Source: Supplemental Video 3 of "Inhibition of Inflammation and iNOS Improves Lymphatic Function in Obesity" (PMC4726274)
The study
The authors feed male C57BL/6 mice normal chow or a high fat diet (60% kcal from fat, 8–10 weeks; obese mice weigh at least 40 g). They treat the mice with topical tacrolimus (a T cell inhibitor), an iNOS inhibitor or vehicle, and measure lymphatic function in the hindlimb.

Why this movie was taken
It is one of four videos (lean control, lean tacrolimus, obese control, obese tacrolimus). By file order and legend, this is the obese control, given vehicle (Vaseline) on the skin for two weeks. Indocyanine green (ICG), a near-infrared dye taken up by lymphatic vessels, was injected into the skin of the right distal hind paw; the injection site is at top right. Single greyscale panel: brighter means more ICG signal. The mouse is anaesthetised and warmed. Imaging began 20 min after injection, one image every 8 s for 30 min, condensed to 30 s. The authors counted pulsations only in the final 20 min, to avoid effects of positioning the animal. No scale bar or printed clock.

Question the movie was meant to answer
Does ICG signal in the hindlimb collecting lymphatic vessels fluctuate over time, and how often?

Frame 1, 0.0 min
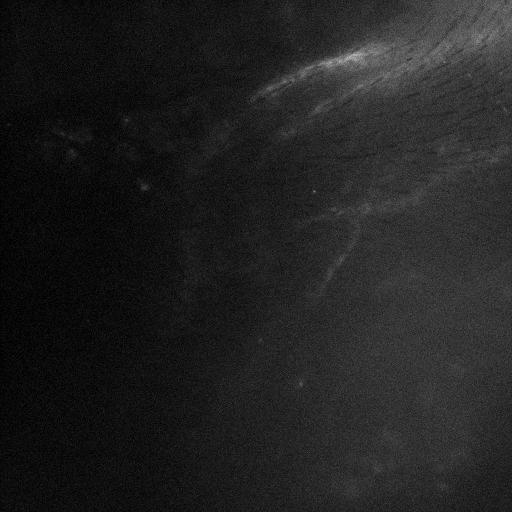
The hindlimb's collecting lymphatics are carrying interstitial fluid away from the paw, and ICG makes that fluid visible. From other work, ICG binds proteins such as albumin, enters blind-ended initial lymphatics through flap-like endothelial junctions, and drains into collectors. Collectors are chains of lymphangions, segments bounded by one-way valves and wrapped in lymphatic muscle. Calcium-driven action potentials squeeze each segment, stretch from filling raises the rate, and pulses of endothelial nitric oxide help it relax. In inflamed tissue, iNOS-expressing leukocytes around the vessel can swamp that local signal and weaken contraction, which is why the study tests T cell and iNOS inhibition. This obese, vehicle-treated animal shows the untreated state; rhythmic changes in ICG along a vessel would report packets of lymph passing.

About 20 minutes after injection, dye has already entered the vessels: two roughly parallel tracts leave the paw side, one much brighter, and a fainter tract farther across the limb gives off a side branch. All fade away from the injection site, so they probably hold less dye there or run deeper. Haze near the paw could be dye still in the interstitium, leakage, or light scattered by skin and fat. A single frame shows filling, not pumping.

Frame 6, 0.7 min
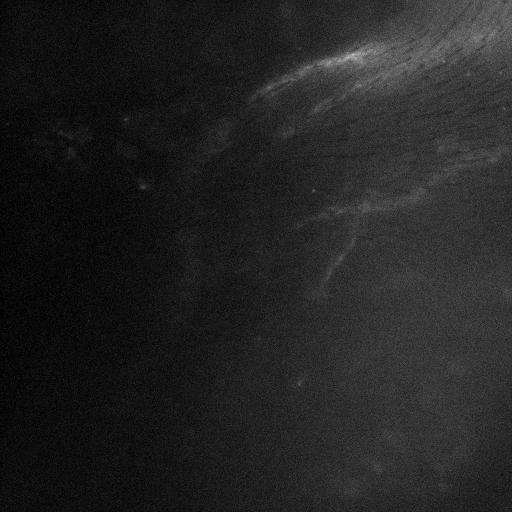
The fainter collector across the limb and its side branch are probably receiving a little more dye-laden lymph. Both hold roughly steady at first, then stand out slightly more clearly from about 0.4 min and stay that way to the end of the interval. Trunk and branch gain ICG together, as expected if a shared upstream segment feeds them, but no front of dye can be followed, so the direction of flow is not shown.

The brightest collector keeps nearly the same signal, which argues against a general change in illumination. Small shifts of the limb and overlying hair could still account for part of the difference, and for the changed texture of the neighbouring tract.

This rise without a fall fits slow filling, or the start of a packet, but is not a contraction cycle. Mouse collectors can contract several times a minute in other work, so brief beats could slip between images taken 8 s apart; the steady bright vessel is not proof of a silent pump.

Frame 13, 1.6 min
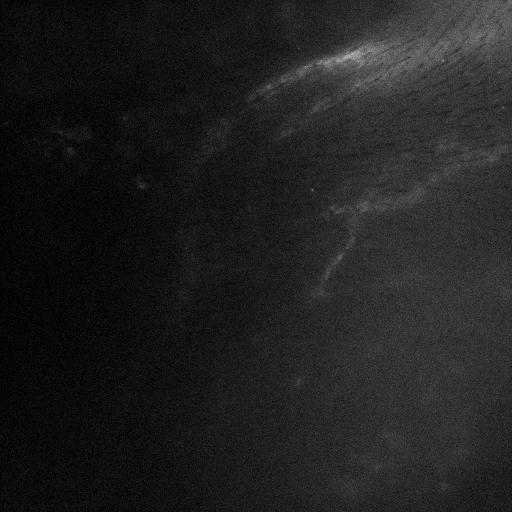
The fainter collector across the limb has probably just emptied one segment. Its stretch beyond the side branch, on the side away from the paw, holds ICG steadily until about 1.5 min, then nearly vanishes by 1.6 min, while the trunk on the paw side stays filled. Loss this fast and this local fits a lymphangion contracting and ejecting its lymph through a valve, rather than gradual washout. Dye cannot be seen arriving farther along, so the ejection is inferred.

The side branch does not empty with it: its far end dims around 0.8–0.9 min, then recovers and is clearest at 1.6 min. The two arms therefore seem to fill and empty separately, although a shared feeder remains possible. The brightest collector changes little, which argues against a change in lighting, but a slight limb or hair movement could still hide one short stretch. If that stretch refills, pumping becomes the stronger reading; a rate cannot yet be given.

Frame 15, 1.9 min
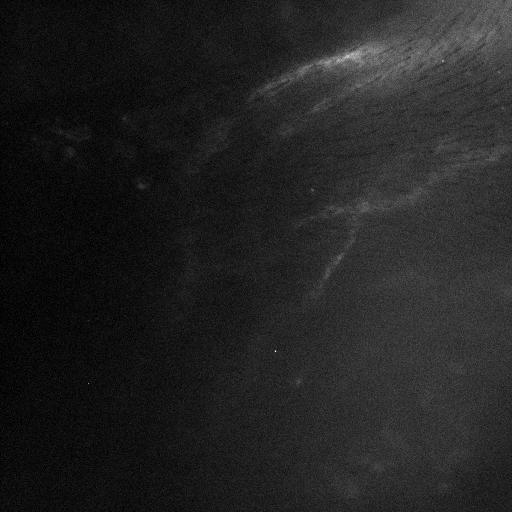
The emptied segment of the fainter collector is refilling, so this movie now shows a loss and return of ICG at one place, as expected from one lymphangion beat. Its stretch beyond the side branch, nearly dark at 1.6 min, is faintly traced at 1.7 min and clear again by 1.9 min. After a contraction, lymphatic muscle relaxes and lymph from the neighbouring upstream segment refills the lumen, while valves limit backflow. The stretch returns along its length without a visible front, so filling from the paw-side trunk is probable but not shown.

The side branch does the opposite: its far end, brightest at 1.6 min, becomes dimmer and more diffuse, perhaps as lymph moves on. This supports separate filling of the two arms. The brightest collector and a small spot beyond the branch hold their places, making whole-limb movement less likely, though local hair or skin shifts remain possible. One cycle sampled every 8 s gives no rate.

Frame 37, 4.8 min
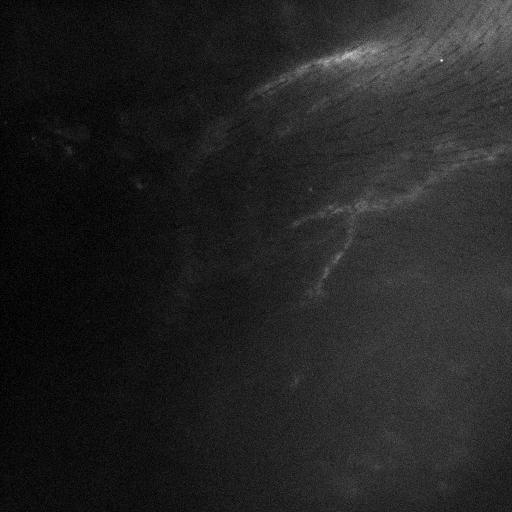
The fainter collector beats again while it goes on filling. Its stretch beyond the side branch, which emptied at 1.6 min, loses about half its ICG within one 8 s step at 3.6 min and is back by 3.9 min, with the paw-side trunk still filled. A second loss and return at the same place, two minutes after the first, makes a contracting lymphangion the stronger reading; skin and hair hold still as it happens. The side branch's far end becomes briefly clearer in the same image, as it did at 1.6 min, so the two arms may be linked.

Between beats, trunk, segment and branch all gain lymph and stand out more by 4.8 min, which favours a shared upstream feed. The branch now finishes in a small wider patch, perhaps lymph collecting before a valve or a junction with another vessel, since a very faint tract runs on beyond it.

The tract beside the brightest collector stays nearly level to about 4 min, then loses roughly a quarter of its ICG by 4.8 min while that collector stays bright. This slow loss looks more like reduced filling than a contraction.

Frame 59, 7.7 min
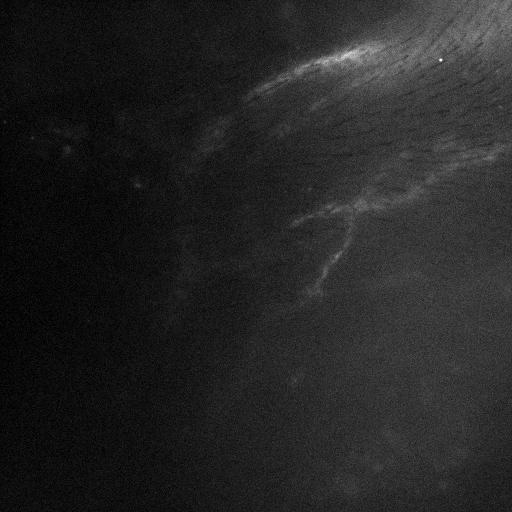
The fainter collector makes a third beat in the segment that emptied at 1.6 and 3.6 min. Its stretch beyond the side branch stays filled to 6.7 min, loses about half its ICG toward its far end at 6.8 min, and is traced to its full length again by 7.1-7.2 min, while the paw-side trunk and most of the side branch stay filled. Three losses and returns at one place, about 2 and 3 minutes apart, fit slow and irregular lymphangion beats; skin and hair do not jump as it happens. The side branch's far-end patch dims in the same image, whereas it brightened at the first two beats, so the link between the arms is not fixed.

From about 6.3 min, a faint strand running from the branch point back toward the paw stands out a little more, perhaps a second feeder. The brightest collector gains slightly, and its likely continuation away from the paw also becomes clearer by 7.2-7.7 min, as if dye-laden lymph is reaching farther along. The tract beside that collector keeps fading until about 5.2 min, then recovers part of its loss by 6.5 min, so its reduced filling was temporary.

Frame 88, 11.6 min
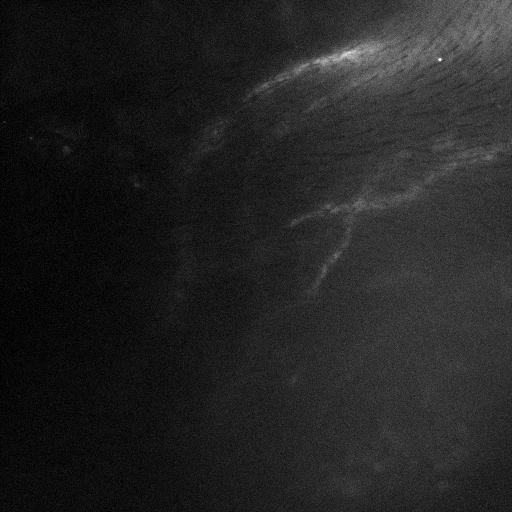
The hindlimb collectors mostly hold their lymph over these four minutes. The fainter collector's segment that emptied at 1.6, 3.6 and 6.8 min stays filled in every 8 s image, as does its paw-side trunk, so a beat like those three would have been seen. Inflow and outflow look nearly balanced, although a vessel can look equally full whether lymph is moving through it or standing still, and shallow or very brief beats could still be missed.

The side branch loses ICG at its far-end patch from about 8.3 min, and the patch is barely distinct through 9-11 min. It returns for two images at 11.2-11.3 min and is gone again by 11.5 min, just as the very faint tract beyond it dims. Such a quick gain and loss fits a small packet passing, or being held for a moment, at that point; the change is weak, so this is only probable.

The tract beside the brightest collector gains a little ICG slowly, without pulses. Its patchy look comes more likely from overlying hair than from pumping.

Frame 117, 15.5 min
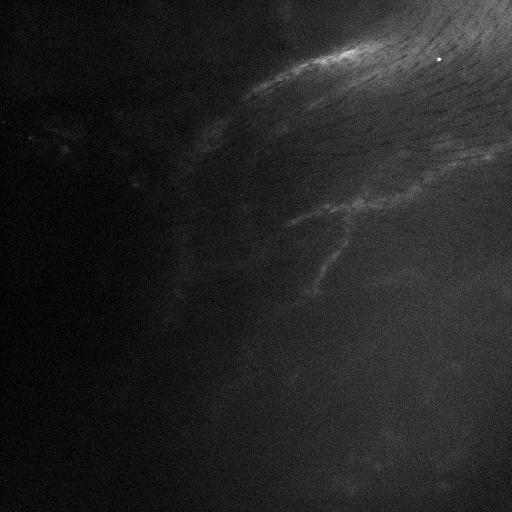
The fainter collector stays filled, with no emptying of its earlier beating segment in any 8 s image, while lymph shifts slightly around its branches. The side branch's far-end patch, nearly gone at 11.6 min, returns by about 12.1 min, vanishes for two images at 14.0-14.1 min, and is distinct again from 14.3 min. The very faint tract beyond it dims just before, at 13.7-13.9 min. These changes take well under half a minute, so they fit small beats or packets around this point better than slow pooling, although the signal is weak and no packet can be followed.

Upstream, the faint strand suggested as a second feeder loses ICG gradually, mostly after 13.5 min, and is barely traceable by 15.5 min, while the main trunk stays filled. If it is a vessel, it is probably carrying less dye. The branch also looks narrower and smoother, which could mean a less distended lumen or slightly different overlying skin and hair.

The brightest collector remains steady, with no ejection at this sampling. This quiet spell in two collectors does not by itself show that obesity has silenced the pump.

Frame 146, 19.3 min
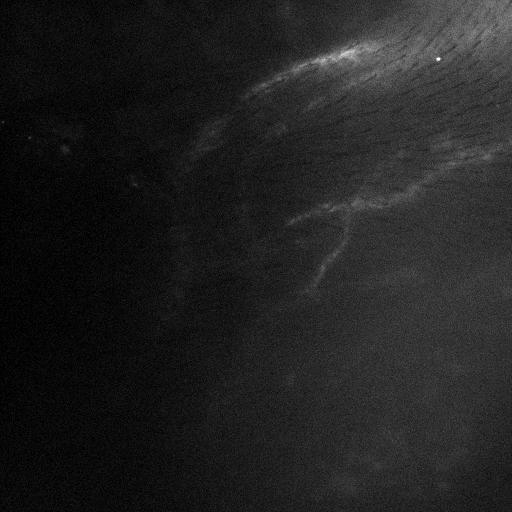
The collectors remain filled, and neither the fainter collector's earlier beating segment nor the brightest collector empties in any 8 s image. The quiet spell since 6.8 min has therefore lasted more than 12 minutes in that segment, although shallow beats that eject little of the contents could pass unseen.

The side branch shows the only brisk change. The very faint tract beyond its far end dims at about 18.9-19.1 min, and its far-end patch, distinct until 19.1 min, loses most of its ICG at 19.2-19.3 min. This fits a small amount of lymph moving on, but it is a weak signal. The branch itself also holds slightly less dye by the end. The whole field, including tissue-free background, is dimmer in the last image, so the apparent dimming of the paw-side trunk there is probably not a loss of lymph.

The brightest collector stays strongly filled and loses only a little ICG over these minutes. Its continuation away from the paw brightens slightly in a few images, most at 18.9 min, too weakly to identify a packet. Steady ICG fits balanced inflow and outflow, or sluggish transport.

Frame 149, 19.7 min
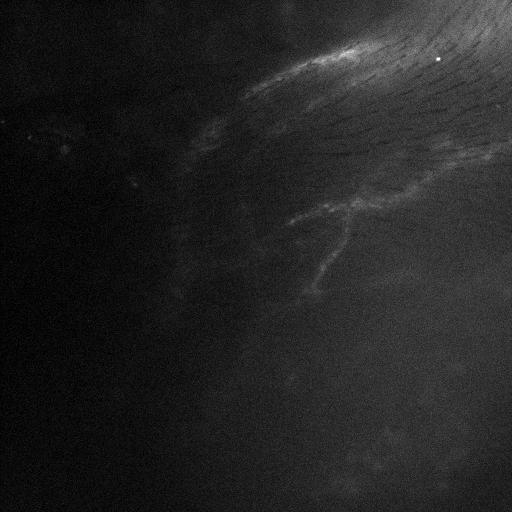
The side branch is probably collecting lymph at its far end again. The small patch there, weak at 19.3 min, becomes more distinct by 19.6 min and stays so at 19.7 min, while the paw-side trunk changes little. A local return without an obvious gain upstream makes lower dye input a less likely reason for the dimming at 19.3 min. Lymph arriving faster than it leaves, perhaps at a valve, at a junction or where the vessel dives, would fit, but no packet can be followed along the branch. This loss and return within about half a minute resembles the one at 14.0 min, so the patch may be marking small, infrequent beats.

The segment that emptied at 1.6 min stays filled in all four images, taken about 8 s apart, so no beat like that first one occurs here. So short a quiet stretch cannot give a rate. The brightest collector also holds its lymph, with only small changes in texture.

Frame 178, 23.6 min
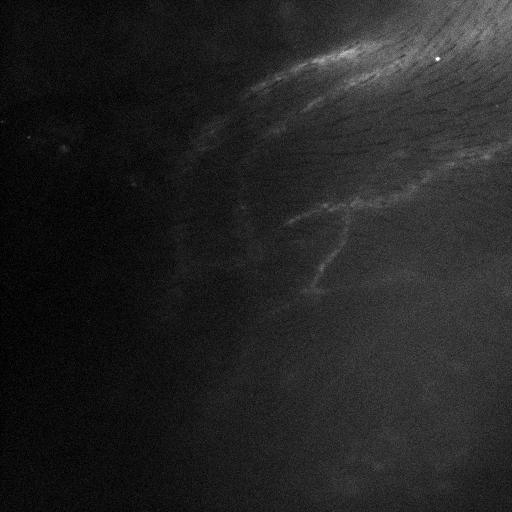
The hindlimb collectors resume strong pumping in this interval. The brightest collector ejects first: its paw-side segment loses more than a third of its ICG at 20.9-21.1 min while its continuation and a faint tract farther along the limb brighten, then it refills over about half a minute. Loss near the paw paired with gain farther along fits lymphatic muscle driving a packet away from the paw, the first clear one in this vessel. The fainter collector follows: its segment beyond the side branch empties almost completely at 22.4 min and refills by about 23 min, its first beat since 6.8 min. Skin and hair hold still during both events.

The collector beside the brightest one also refills. Its ICG rises steadily from about 20.4 min to nearly double by 23.6 min, with a faint continuation curving away from the paw. This gain is too slow for one beat and fits greater inflow or recruitment of a parallel route.

A faint strand meets the side branch's far-end patch and lights up at 22.3-22.4 min, just as the segment empties. It brightens first next to the patch, so lymph probably enters it from there, and the patch is more likely a vessel junction than a pool before a valve.

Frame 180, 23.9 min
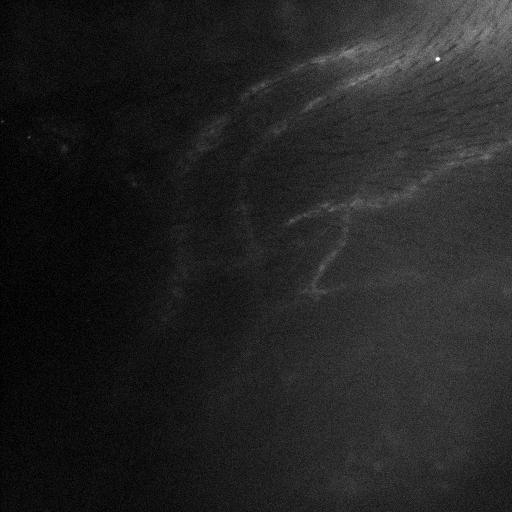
The brightest collector is ejecting lymph into its next stretches again, about three minutes after its ejection at 20.9-21.1 min. Its paw-side segment loses about 40% of its ICG and looks narrower between 23.6 and 23.9 min, while its continuation away from the paw brightens, slightly at 23.7 min and more by 23.9 min, including a part farther along the curve. Loss upstream paired with gain downstream fits lymphatic muscle squeezing a filled lymphangion and driving its contents through a valve. Flow away from the paw is therefore likely, but no discrete front is seen, and without refilling this is half a cycle.

The neighbouring collector also gains ICG, and its curved continuation is now a thin, nearly continuous line. This extends its refilling, perhaps with a separate packet. The strand at the side-branch junction brightens slightly, while the fainter collector barely changes, which makes a general lighting change unlikely. The segment that emptied at 22.4 min stays filled, so the collectors need not beat together.

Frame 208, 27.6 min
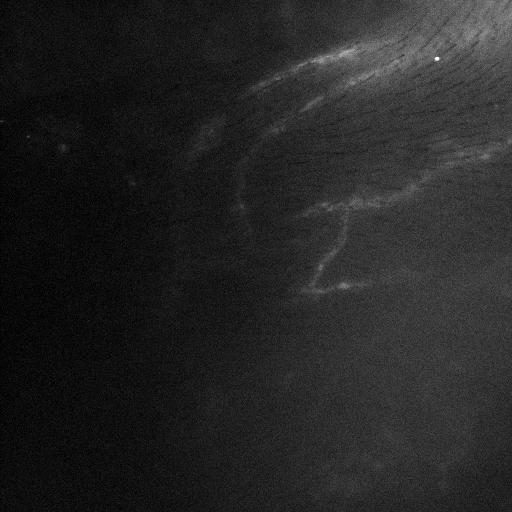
The brightest collector passes lymph into its continuation in two more packets. Its paw-side segment is most of the way refilled by 24.4 min, loses ICG again by 24.7 min, refills slowly to 26.0 min, empties to its lowest at 26.3 min, and is nearly refilled by 27.2 min. The continuation brightens as the segment empties, peaking at 24.8 and 26.3 min. Opposite changes in successive segments, with still skin, fit a lymphangion emptying forward and refilling from the paw. The two ejections follow the one at 23.9 min by about 0.8 and 2.4 minutes, so the beat is irregular.

The fainter collector's segment beyond its branch empties nearly completely at 24.5-24.7 min, close to the brightest collector's beat, and refills by about 25.3 min. At 27.6 min only its far half empties, without refilling yet.

The strand at the side-branch junction gains ICG at 24.7-24.8, 26.1 and 27.5-27.6 min, and from 26.1 min its dye reaches farther from the junction. The first and third gains coincide with the fainter collector's emptying, but the second does not. Fainter tracts farther along dim at the same moments, so part of their lymph may be pushed back into the strand; that is a guess.

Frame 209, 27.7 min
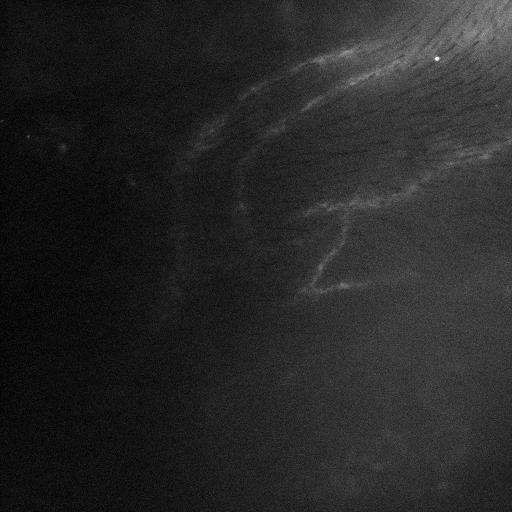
The brightest collector has ejected another packet, within about one 8 s imaging step. Its paw-side segment loses more than a third of its ICG and narrows, the gap to its continuation begins to fill, and the continuation brightens. The faint tract beyond that continuation, which already carried some dye earlier, brightens again farther along the limb. This repeats the earlier loss upstream with gain downstream, and it fits a contracting lymphangion pushing lymph through open valves away from the paw. A change this fast is only just resolved at this imaging rate, so quicker beats could be missed.

The whole field, including tissue-free background, is brighter in this image, so small gains need caution, but the losses and the contrast of each vessel with its surroundings are not explained by that.

The neighbouring collector keeps its ICG near the paw while the far tip of its curved continuation weakens slightly. The fainter collector's segment beyond its branch stays emptied toward its far end. At the side-branch junction, the strand holds most of the ICG it gained at 27.6 min, its spot slightly less distinct, perhaps as lymph starts to spread along it.

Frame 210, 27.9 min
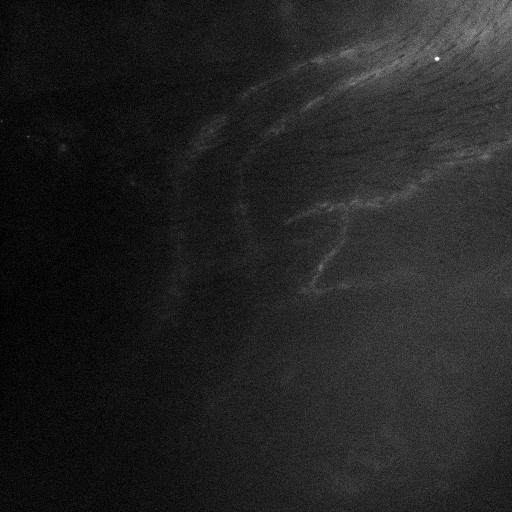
The collectors are moving lymph farther along the limb, and the brightest one is still emptying. Its paw-side segment dims further to about half of what it held at 27.6 min, while the gap beyond it remains filled, and the distant tract is now longer and clearer. That tract has held a little dye since the start and brightened with earlier ejections, so this fits one more packet advancing through several lymphangions away from the paw.

The neighbouring collector loses ICG in the upper part of its curved continuation while the far end regains it, as if its lymph has moved along. The fainter collector's segment beyond its branch is traced faintly toward its far end again, so it is partly refilled after the emptying at 27.6 min. The strand at the side-branch junction loses about half its signal and returns to its level before this pulse; where that lymph went cannot be seen.

These vessels change within the same few images, so their beats may be coupled. The skin and hair stay in place, which makes a passive squeeze by limb movement less likely, and the strand's loss argues against a general brightening.

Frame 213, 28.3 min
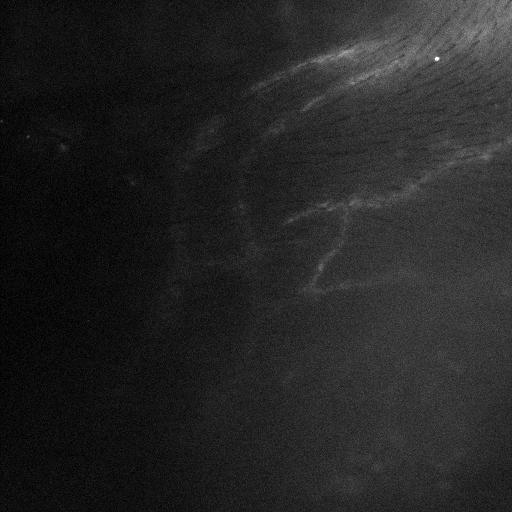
The brightest collector is refilling after its ejection, so one beat can be followed at 8 s steps. By 28.0 min the gap beyond its paw-side segment has emptied and the continuation has dimmed. The paw-side segment then regains ICG, about two thirds of what it lost by 28.3 min, and ends sharply at the gap. Emptying took about a quarter of a minute and refilling is slower, as expected if lymphatic muscle relaxes and lymph re-enters from the paw side while a valve at the gap closes.

The distant tract also fades, so the packet has probably drained onward. Some backflow through a leaky valve could look similar, since its exit is not seen.

The neighbouring collector's curved continuation thins in its upper part while its far end persists, and a faint strand there now links toward the distant tract, perhaps a connecting vessel. The side-branch strand changes little. The fainter collector's segment goes on refilling and is close to full, so these vessels need not be in step.

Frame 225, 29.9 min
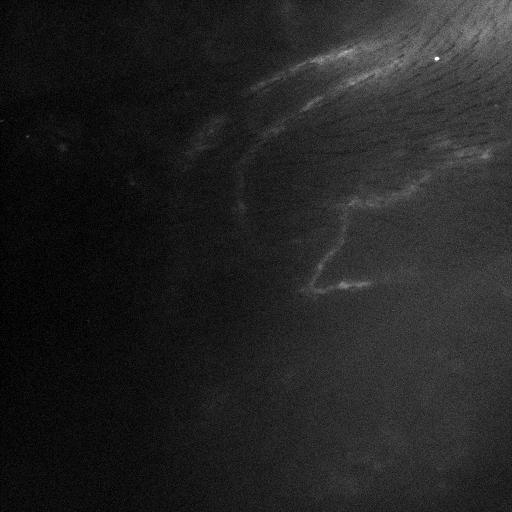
The fainter collector has ejected lymph from the same segment that emptied at 22.4 and 24.7 min, again almost completely. Its stretch beyond the side branch holds ICG until 29.6 min, dims at 29.7 min and is nearly gone at 29.9 min, while the trunk stays filled up to the branch point. Refilling has not been seen this time.

The strand at the side-branch junction pulses at 28.8 min without any emptying of that segment, then gains again from 29.3 min, before the segment empties, to its brightest at 29.9 min. Simple alternation between the arms does not explain this. Faint tracts farther along, including the far end of the neighbouring collector's curve, dim at both moments, so a shared outflow may be closing or contracting and sending lymph into the strand; this is a guess.

The brightest collector completes its refilling by 28.9 min and beats once more: its paw-side segment empties by 29.2 min as the gap and continuation fill, then regains most of its ICG by 29.9 min. The neighbouring collector fills its upper continuation at 29.5-29.9 min, after that ejection, which supports separate beats over a common squeeze. The pump in this obese animal's collectors is therefore active, but irregular.

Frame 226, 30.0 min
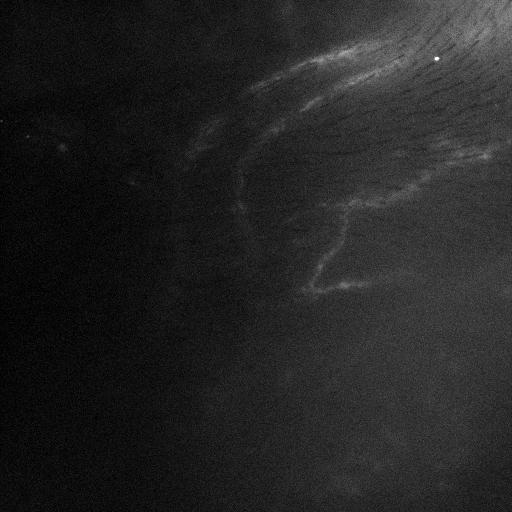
The fainter collector is beginning to refill the segment it emptied at 29.9 min, so the movie ends partway through a beat that nearly emptied it, as at 22.4 and 24.7 min. ICG returns within one 8 s step as a small spot just beyond the branch point and a thin trace farther along, with the trunk still filled. The same early, incomplete return appeared at 1.7 min after the first emptying, as expected when lymphatic muscle relaxes and upstream lymph re-enters. Supply from the trunk is probable, but the patchy return shows no continuous front.

The strand at the side-branch junction dims as the segment refills, reversing the pairing seen at 29.9 min. The pairing is loose, however, since the strand also brightened at 26.1 and 28.8 min without this segment emptying.

The brightest collector's paw-side segment stays filled and is more even toward the paw, consistent with continued filling after its last beat. The neighbouring collector loses a faint link within its curved continuation, too small a change to call a contraction.

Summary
The hindlimb's collecting lymphatics carry ICG-labelled interstitial fluid from the paw. From other work, lymphatic muscle squeezes each lymphangion and one-way valves direct the lymph onward. In this obese, vehicle-treated mouse, pumping came in two spells with a long quiet period between. The fainter collector emptied a segment beyond its side branch, partly to nearly completely, at 1.6, 3.6 and 6.8 min, refilling within about half a minute. It then stayed filled for more than 15 minutes, with only faint, brief changes around the side branch's far end. The brightest collector showed no ejection until 20.9 min. Its paw-side segment then lost ICG as its continuation gained it, with lows at 21.1, 23.9, 24.7, 26.3, 27.9 and 29.2 min, which probably shows packets moving away from the paw. The fainter collector resumed at 22.4 min and emptied again at 24.7, 27.6 and 29.9 min. The neighbouring collector faded from 4 to 5 min, partly recovered, then nearly doubled its ICG from 20 to 24 min. Skin and hair drifted only slowly and did not jump at these events, so pumping is the best reading, although muscle and valves are not labelled.

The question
Yes, ICG fluctuates in the collectors. Over the final 20 minutes, the part the authors counted, the brightest collector made six ejections and the fainter collector's segment four, averages of about 0.3 and 0.2 per minute. All fell in the last 9 minutes, at irregular intervals of 0.8–2.9 min, so the average hides a silent first half. These are minimum counts: one image every 8 s cannot resolve cycles shorter than about 16 s, and another mouse study recorded about 9 contractions per minute on chow and 4 on a high fat diet (PMC3979858). In the lean control recording of the same paper, the main collector emptied about 13 times in the same 20 minutes, and its beats began near 6 min. That agrees with weaker pumping in obesity, but it is one animal each and proves nothing alone.

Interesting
1. Three collectors become active within about two minutes of each other, at 20.4–22.4 min, after a long quiet period. A shared cause such as rising lymph load, temperature or lighter anaesthesia is possible; the timing is clear, the cause is a guess. Recording core temperature and anaesthetic depth alongside, or adding a fluid load at the paw, would test it.

2. The strand at the side branch's junction fills from the junction outward, at 22.4, 24.8, 26.1, 27.6, 28.8 and 29.9 min, as faint tracts farther along lose ICG. Four of these pulses match the fainter collector's emptying; 26.1 and 28.8 min do not. Lymph may be diverted or pushed backward into the strand, or the strand may be another outflow. Confidence is good for the filling direction, low for the cause. Faster imaging with a second dye injected upstream of the strand would tell.

3. The brightest collector keeps a dim gap before its continuation, visible at 0.0, 19.7 and 30.0 min, which fills during ejections. It may mark a valve or a well-emptied lymphangion; a deeper course is possible. Confidence is moderate that the gap is real, low for its cause. Whole-mount staining for Prox1, integrin α9 and smooth muscle actin would test it.

